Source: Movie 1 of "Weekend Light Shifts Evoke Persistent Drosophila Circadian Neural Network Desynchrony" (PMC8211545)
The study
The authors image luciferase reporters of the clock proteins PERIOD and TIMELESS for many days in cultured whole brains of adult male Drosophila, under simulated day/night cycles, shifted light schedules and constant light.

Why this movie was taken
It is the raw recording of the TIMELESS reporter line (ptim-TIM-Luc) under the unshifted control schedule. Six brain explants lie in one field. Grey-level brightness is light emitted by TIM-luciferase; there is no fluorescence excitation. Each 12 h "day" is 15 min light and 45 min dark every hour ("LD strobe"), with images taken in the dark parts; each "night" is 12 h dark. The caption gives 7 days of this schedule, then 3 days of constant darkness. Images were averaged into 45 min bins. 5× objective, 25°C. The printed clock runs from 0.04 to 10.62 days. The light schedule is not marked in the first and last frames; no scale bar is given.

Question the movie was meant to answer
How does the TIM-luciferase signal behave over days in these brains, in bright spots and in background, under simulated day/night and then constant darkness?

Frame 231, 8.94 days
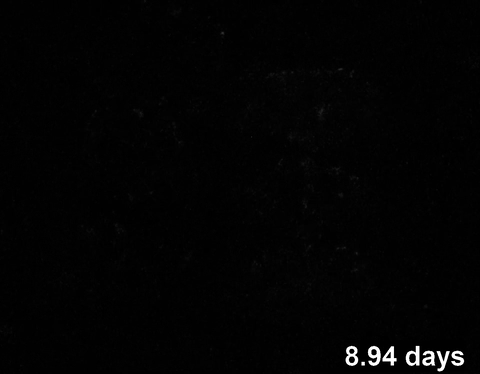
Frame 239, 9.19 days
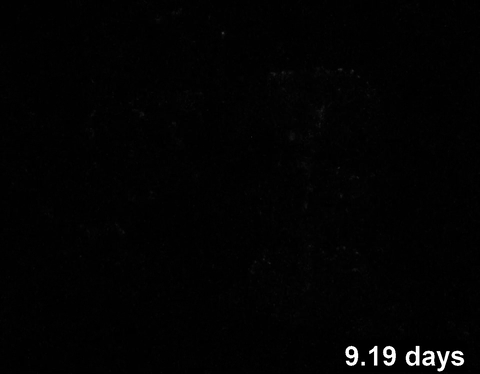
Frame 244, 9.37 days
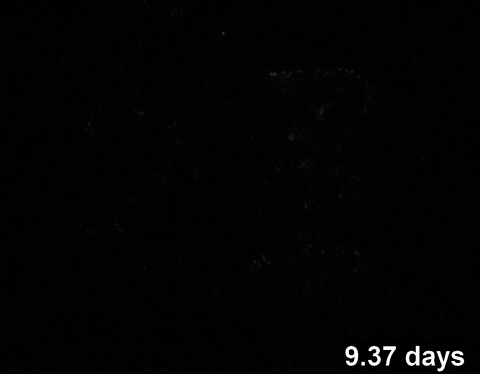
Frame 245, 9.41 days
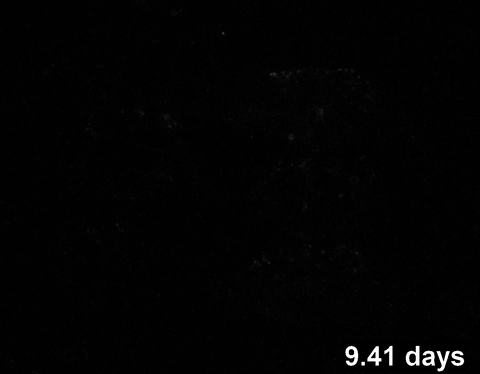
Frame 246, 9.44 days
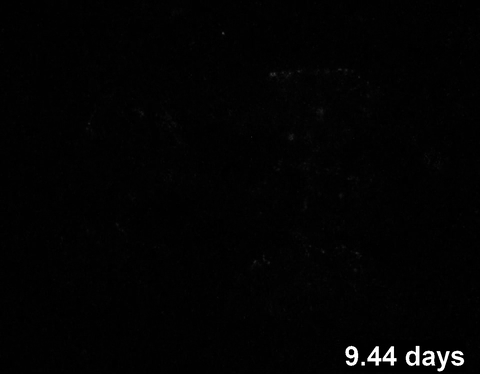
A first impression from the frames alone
The first TIM peak in presumed darkness comes about 1.4 days after the last scheduled peak, almost half a day off the entrained timetable. Seen: dorsal clusters peak near 6.9 days, drain slowly instead of emptying sharply, are low at 7.5-7.8 (frames 194-202), and peak at about 8.2-8.5. The usual nightly peak near 7.9 is missing. The next interval, to about 9.4-9.5, is shorter. Established: light clears TIM through CRY, and the free-running fly clock normally starts close to its entrained phase. Inference: one stretched interval followed by a more normal one looks more like a single large delay at release than a long period. The morning light may clip a TIM profile that would otherwise drain late, or slow dark clearance may delay the next round of transcription. Unmarked light, damping or loss of synchrony are alternatives.

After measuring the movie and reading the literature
Isolated fly-brain TIM rhythm free-runs near 31 hours
After the scheduled end of the light cycle, most bright TIM-luciferase spots in these cultured fly brains peak about 31 hours after their last entrained peak and about 31 hours apart again, which matches the roughly 30-hour rhythm already published for this reporter in isolated brains kept in darkness.

What cannot be tested comes first: there is no light log, no second TIM-Luc dish and no cry-null TIM-Luc movie. The result rests on six brains in one dish and two damped dark cycles.

In light-dark cycles, morning light drives CRY-dependent loss of TIM (established knowledge). For six days the spots here peak about 24-25 h apart and empty steeply after dawn.

The reader noticed that the first peak after the last scheduled cycle is late. That is real. Among 31 spots chosen without regard to dark phase, 20 peak at 8.05-8.5 d and 4 near 7.9 d. In 26 of 31 the signal is higher at 8.18-8.35 d than at 7.80-7.97 d; after nights 4-6 the same holds in 0, 0 and 2 of 31. A simulated 24 h rhythm with the measured noise puts only 1-6 of 31 spots after 8.05 d. The delay is 7-8 h, less than almost half a day.

The reader then saw a shorter second interval and inferred a single delay. This does not hold. The second interval is 31.5 h in the summed trace and 30.0 h with equal weights; 21 of 26 spots exceed 27 h and 14 of 25 shorten, close to half. Simulated single-delay data give 22.5-25.5 h for these averages, simulated long-period data 29-33 h. Against this, two brains (ML, MR; nine spots) have second intervals of 26-27 h, and one earlier averaging method gave a short interval.

A long rhythm in this preparation is published. Versteven and colleagues found 30.0 +/- 0.8 h for ptim-TIM-luc brains in darkness at 25 C, and about 31.5 h in imaged DN1 neurons, without an explanation. The reporter runs at 24.0 h in halteres and TIM-Luc flies behave at 23.7 h. This points to the isolated brain, but the cause is untested here. In the PER-Luc movies, 0 of 4 groups show a clear 31 h interval.

The source paper plots the late peak in Fig. 2A-B; the passages I read do not remark on it.

The light record is uneven. Imaging keeps its hourly daytime cadence to 8.5 d, although the caption puts darkness at 7 d. TIM falls slowly on the morning of day 7 and rises on day 8, so darkness is more likely, by inference.

Conclusion: a real late peak, overstated in size and misread as a single delay; best explained by the known long free-running period of this reporter in isolated brains.

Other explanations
(1) One large delay at release, then a near-normal period (the reader's reading), about 7%. For: ML 26.2 h and MR 27.0 h second intervals; a check pooled average; the published PER trace in Fig. 2A looks like ~1.15 then ~1.0 d by eye. Against: 21 of 26 spots have a second interval above 27 h; bootstrap probability of a second interval below 27 h is 0-1%; single-delay simulation does not reproduce the averages.
(2) Light or a changed schedule still present on days 7-8, about 10%. For: the printed clock keeps the hourly daytime cadence through 7.0-7.5 and 8.0-8.5 d and changes only on day 9; LED timing and shutter are TTL-driven from the acquisition software. Against: TIM falls at about a third of its LD rate on day 7 and rises on day 8, unlike light-driven clearance. Cadence does not prove light; no log.
(3) Damping, noise or desynchrony alone, about 3%. Against: 26 of 31 spots brighten late; the 24 h simulation puts only 1-6 of 31 after 8.05 d. They do limit the second cycle.
(4) Dawn light clipping a TIM profile that otherwise drains late: consistent with the slow day-7 decline, compatible with the best explanation; as cause of the late peak untested.

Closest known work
Nearest: PMC7452380 (Versteven et al. 2020, iScience; opened, passages). Same ptim-TIM-luc reporter, isolated brains, darkness: tau about 30 h at 18-29 C, 30.0 +/- 0.8 h at 25 C (n=14), and 31.7 and 31.4 h in two imaged DN1 groups at 21 C. It calls the periods genuinely long, has no explanation, and cites Sellix et al. 2010 (not opened) for long tim-luc periods in isolated-brain clock neurons. Left as new: only that one dish of six brains, held at 24 h by a week of strobe light, shows the long interval from the first dark cycle; a new example, not a new phenomenon.
PMC6890465 (opened, passages): ptim-TIM-LUC in whole flies, rapid damping in DD; no isolated brains in passages read.
PMC7382950 (opened): PER-LUC explant neuron with ~24 h period; different reporter.
PMC11292970 (opened, passages): not relevant to explant period.

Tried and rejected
Whole-region averages hid the DD peak under diffuse decay. The a check mean used spots partly chosen by their DD peak; repeated with LD-only spots, same peaks. In a check an equal-weight average gave a 16.5 h bootstrap second interval (93% shorter than the first); my first report called this a window-edge effect, which I had not shown. With decay correction and a window starting at 8.95 d it is 30 h; that later start excludes the 8.94 d choice by construction, so it is not independent. The a check fit gave 32.6 h (30.8-35.4), higher than the peak intervals. The 24 h simulation in a check let in the next peak and was uninformative; corrected in a check. Frame cadence and background as light logs: cadence ambiguous, background uninformative. A check failed on memory; rerun as a check.

